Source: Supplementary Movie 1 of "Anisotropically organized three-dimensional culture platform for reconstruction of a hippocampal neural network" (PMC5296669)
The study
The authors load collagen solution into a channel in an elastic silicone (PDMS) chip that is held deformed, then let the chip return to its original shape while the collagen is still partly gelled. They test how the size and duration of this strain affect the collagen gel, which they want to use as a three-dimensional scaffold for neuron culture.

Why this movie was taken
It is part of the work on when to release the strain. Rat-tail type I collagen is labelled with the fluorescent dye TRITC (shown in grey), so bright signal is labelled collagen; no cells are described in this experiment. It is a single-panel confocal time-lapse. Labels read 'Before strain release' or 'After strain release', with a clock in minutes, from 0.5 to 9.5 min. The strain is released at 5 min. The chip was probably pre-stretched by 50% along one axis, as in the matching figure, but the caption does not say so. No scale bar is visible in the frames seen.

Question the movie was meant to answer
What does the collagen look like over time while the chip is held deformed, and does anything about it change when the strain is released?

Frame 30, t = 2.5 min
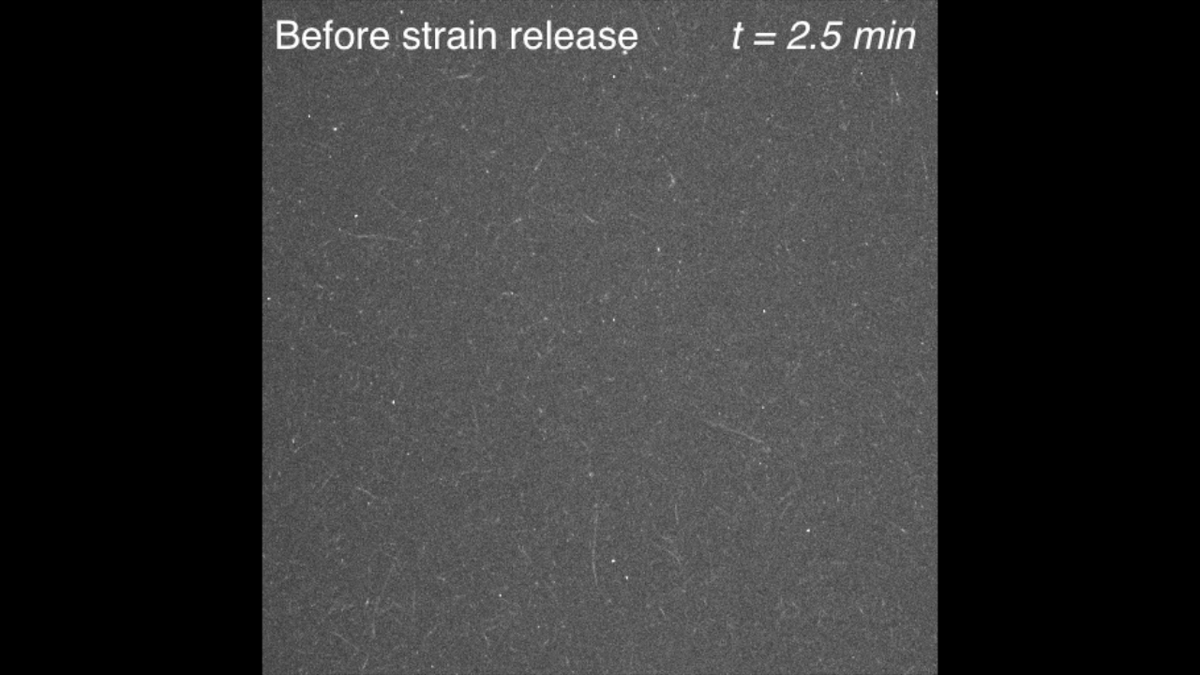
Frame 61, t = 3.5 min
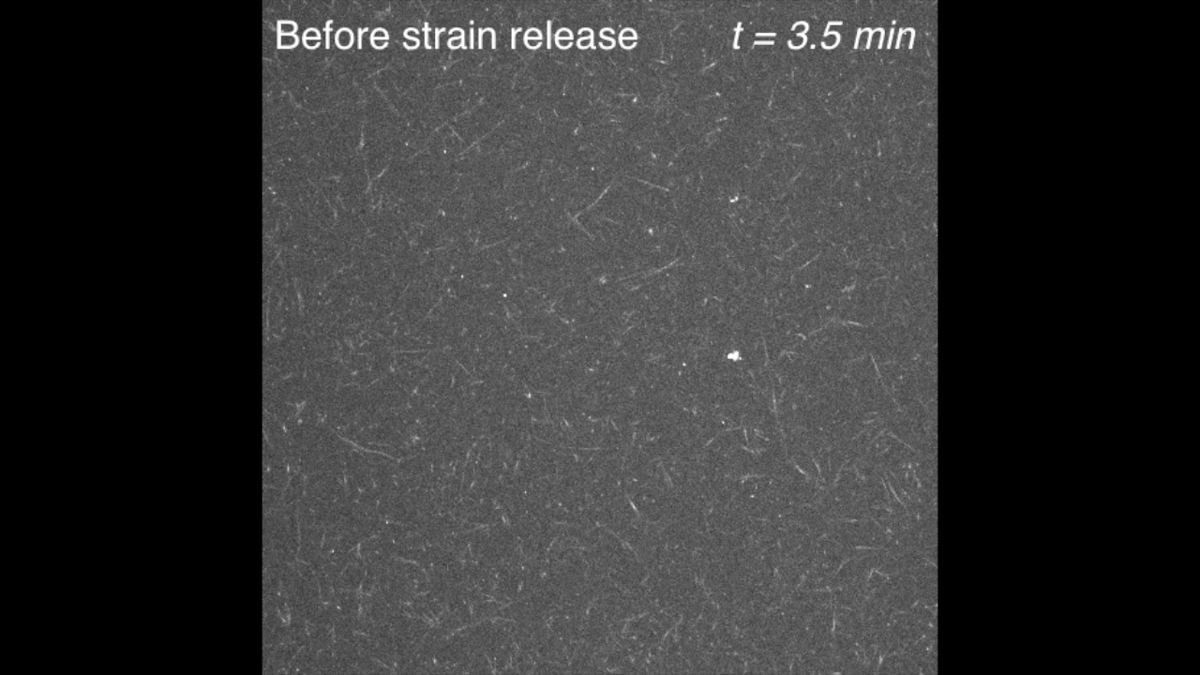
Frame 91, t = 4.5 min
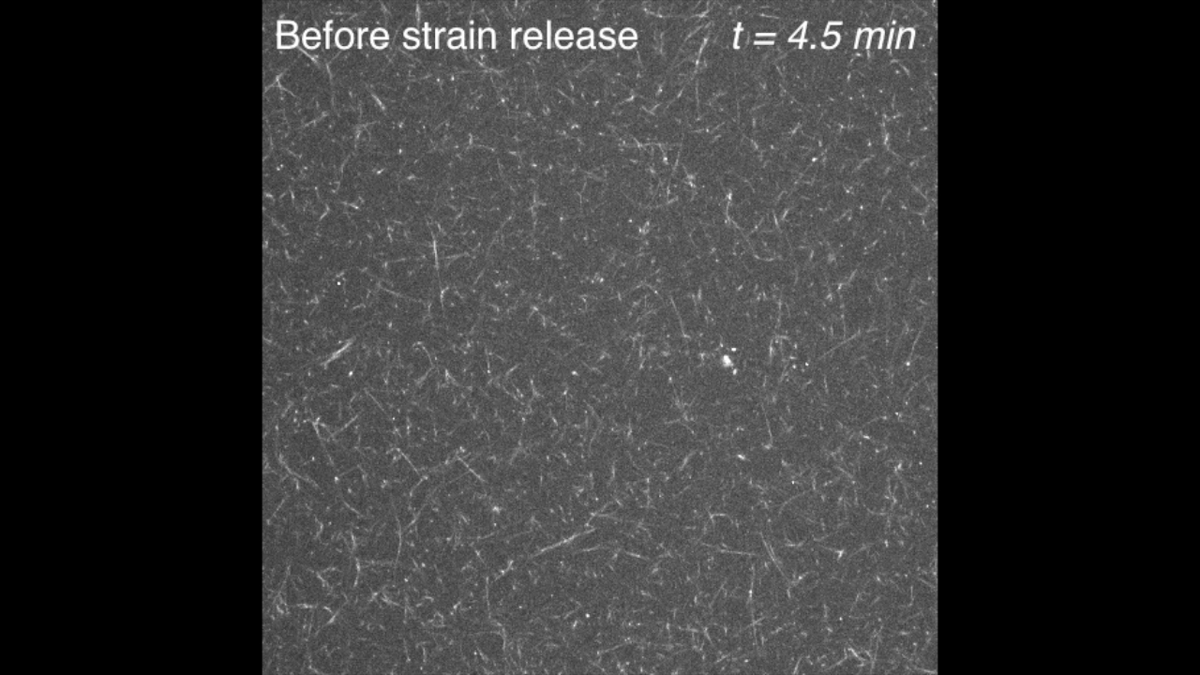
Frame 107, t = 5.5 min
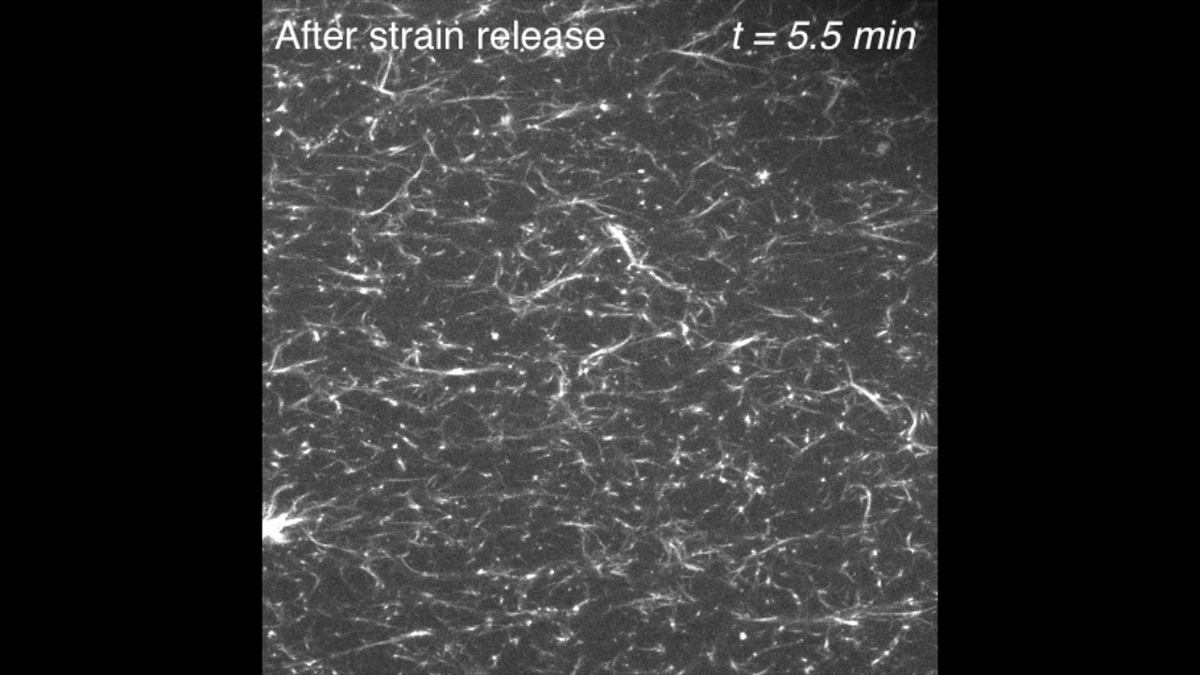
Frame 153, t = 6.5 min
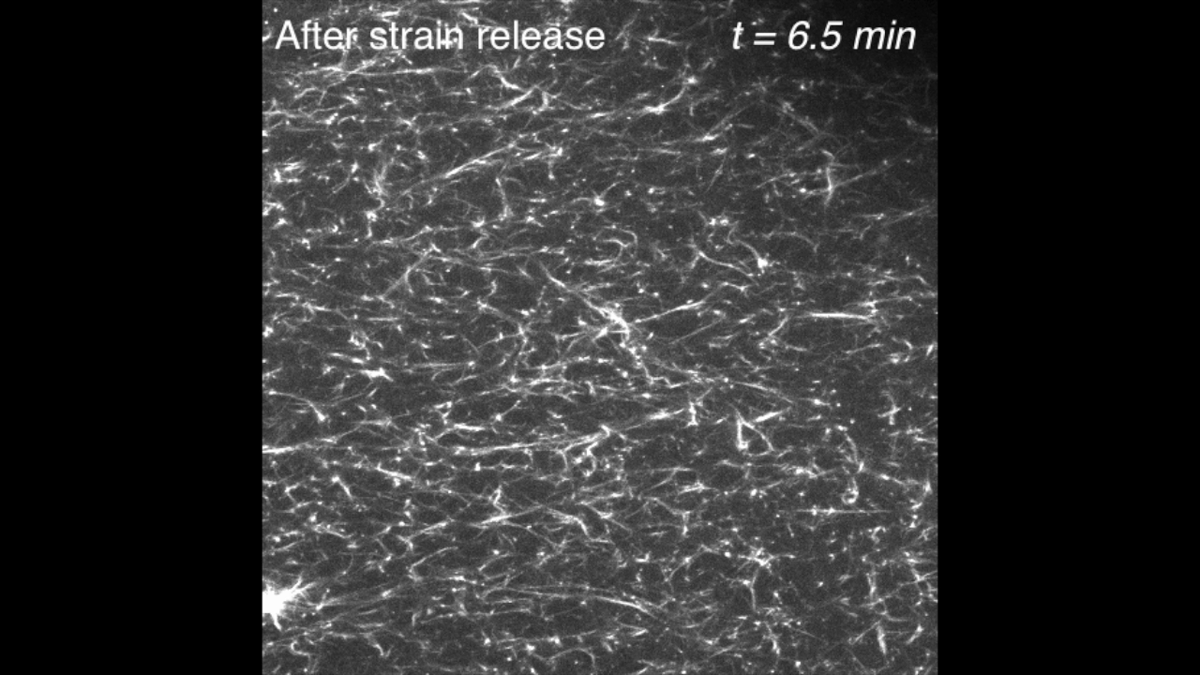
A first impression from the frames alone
Collagen gains a shared fibril direction within one sampling interval of release, more strongly than simple rotation predicts. Seen: fibrils point in mixed directions at 4.5 min and mostly follow one axis at 5.5 min. Order measured for the notes rises from about 0.17 to 0.45, and the new axis is at right angles to the earlier slight bias. Established: uniaxial shortening turns embedded rods away from the shortening axis. Inference: if the strain was 50%, rotation alone should give only about 0.26-0.39, so something else may add order, such as bundling of neighbours, loss of buckled fibrils from the count, or local strain larger than the chip strain. The collagen is linked enough to carry strain yet loose enough to reorient, which suggests a narrow window for release.

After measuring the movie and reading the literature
Collagen alignment on strain release, already plotted
In the one release filmed, half-formed collagen fibrils go from nearly random to lying across the stretch axis between two pictures a minute apart, as the paper itself plots; they may line up somewhat more than rigid rotation gives, but the strain at that spot was not measured, so this stays unproven.

What cannot be tested comes first. Local strain during release was not measured, the pictures before and after do not show matchable material, and no unreleased time-lapse is supplied. There is one release event. Cause is therefore inferred.

What is seen: short collagen fibrils at 4.5 min have a slight bias along the chip's stretch axis (order -0.14 by tracing, -0.21 by structure tensor); at 5.5 min most lie across it (+0.51 and +0.43). All six tiles change sign. Random synthetic fibrils read about zero. "One interval" means two still pictures a minute apart.

The alignment is ordinary here. The paper says orientation changed abruptly on release and plots these same time points in Fig. 2f, earlier bias included. It also tests the holding time. Two of two pre-stretched stacks are aligned and the one unstretched stack is not.

The added claim is order beyond simple rotation. It is partly supported. The paper's model turns fibrils of fixed length (Supplementary Fig. 1) but predicts no population order. I simulated it in noisy thin sections at 50% strain. By tracing, none of 24 runs reaches the measured order, whether fibrils begin random or with a y bias like that seen. That favours an excess.

Other measurements go against it. If fibrils stretch with the matrix and begin random, one of eight runs reaches the traced order and seven of eight reach the structure-tensor value. A thin section favours in-plane fibrils, so the first reader's 0.26-0.39 is not a firm ceiling: the formula gives 0.43 by number and 0.54 by length. From y-biased starts even stretching rods fall short (0 of 16 by tracing, 1 of 16 by structure tensor). Whether the bias applies to the later field is unknown, and the paper's unstretched controls have small biases of either sign.

What might supply an excess is untested in the release interval. In the following four minutes, in one field, order rises from 0.51 to 0.67 while the measured shortening of 5% and 2% predicts only about 0.03; growth on aligned fibrils, which the paper proposes, fits, although one of four steps falls and single steps are within about two errors. Thicker strands appear. Buckling could not be judged.

The nearest other paper opened, PMC2691583, reports alignment and large local contraction in formed collagen gels under tension. In sum: a real, published effect, and a possible excess resting on one event and on assumed strain.

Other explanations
1. Growth or templating, 5.0-5.5 min: about 50% to contribute. Image s.d. 13.8, 27.2, then to 43.0. After release, in the same field, order rises beyond what measured strain predicts: 0.509 to 0.593±0.024 (affine 0.528), then 0.635 (affine 0.601), 0.621 (affine 0.633, below), 0.671 (affine 0.621). The single steps are within about 2 errors; the total rise is clearer. Not measured in the release interval.
2. Local strain above chip strain: about 40%. From a bias near that measured, λ of about 1.65-1.8 (stretching) or >=2 (fixed length) is needed. y shortens a further 4.7% then 2.0% after 5.5 min, x unchanged, then stops; this could be scan distortion by drift, and predicts only about +0.02 and +0.01.
3. Bundling: about 35%. Frame 107 shows thicker branched strands; growth would look the same. Not quantified.
4. Buckled y fibrils lost from the count: about 30%. Long pieces x/y 22/29 before, 96/8 after; y minor/major ratio 0.107, then 0.174, 0.069, 0.270 with n 8, 4, 11: inconsistent, undecided.
5. Different field or depth: could change the size; <5% for the sign (end-point stacks aligned through depth).
6. Detector or display artefact: <3% for the jump.

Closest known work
Nearest, PMC5296669 (source; opened): same movie, jump, axis, release window and rotation model. Left over: only the quantitative comparison of measured order with that model, which is my calculation on one event.
PMC2691583, Strain-Induced Alignment in Collagen Gels, 2009 (opened at selected passages): collagen gels align and densify above about 5% strain, with order parameter and incremental Poisson ratio up to 5, so local deformation can exceed the simple expectation. Differs: fully formed gel pulled, aligned along the pull; here a partly formed gel shortened by recoil.
PMC10720479, Affine Deformation and Self-Assembly Alignment in Hydrogel Nanocomposites, 2023 (not opened; a check opening only): modified affine model in a developing gel; platelets, evaporation.
Seven searches found no paper testing affine rotation in collagen strained during fibril formation; open PMC titles and abstracts only.

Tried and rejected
Field matching across release: failed, degenerate fit; the same method worked after release (98-120 of 120 patches). Affine mapping of traced 4.5 min pieces: 0.14 by number, 0.31 by length, below measured but ignores depth and keeps shortened pieces; replaced by simulated images. Buckling test from curvature: too few y pieces. Continued y shortening as full explanation: predicts only about +0.02. My earlier wording 'excess small or nil from an isotropic start' was too strong for fixed-length rods, of which 0 of 8 isotropic runs reach the traced order, and is withdrawn.

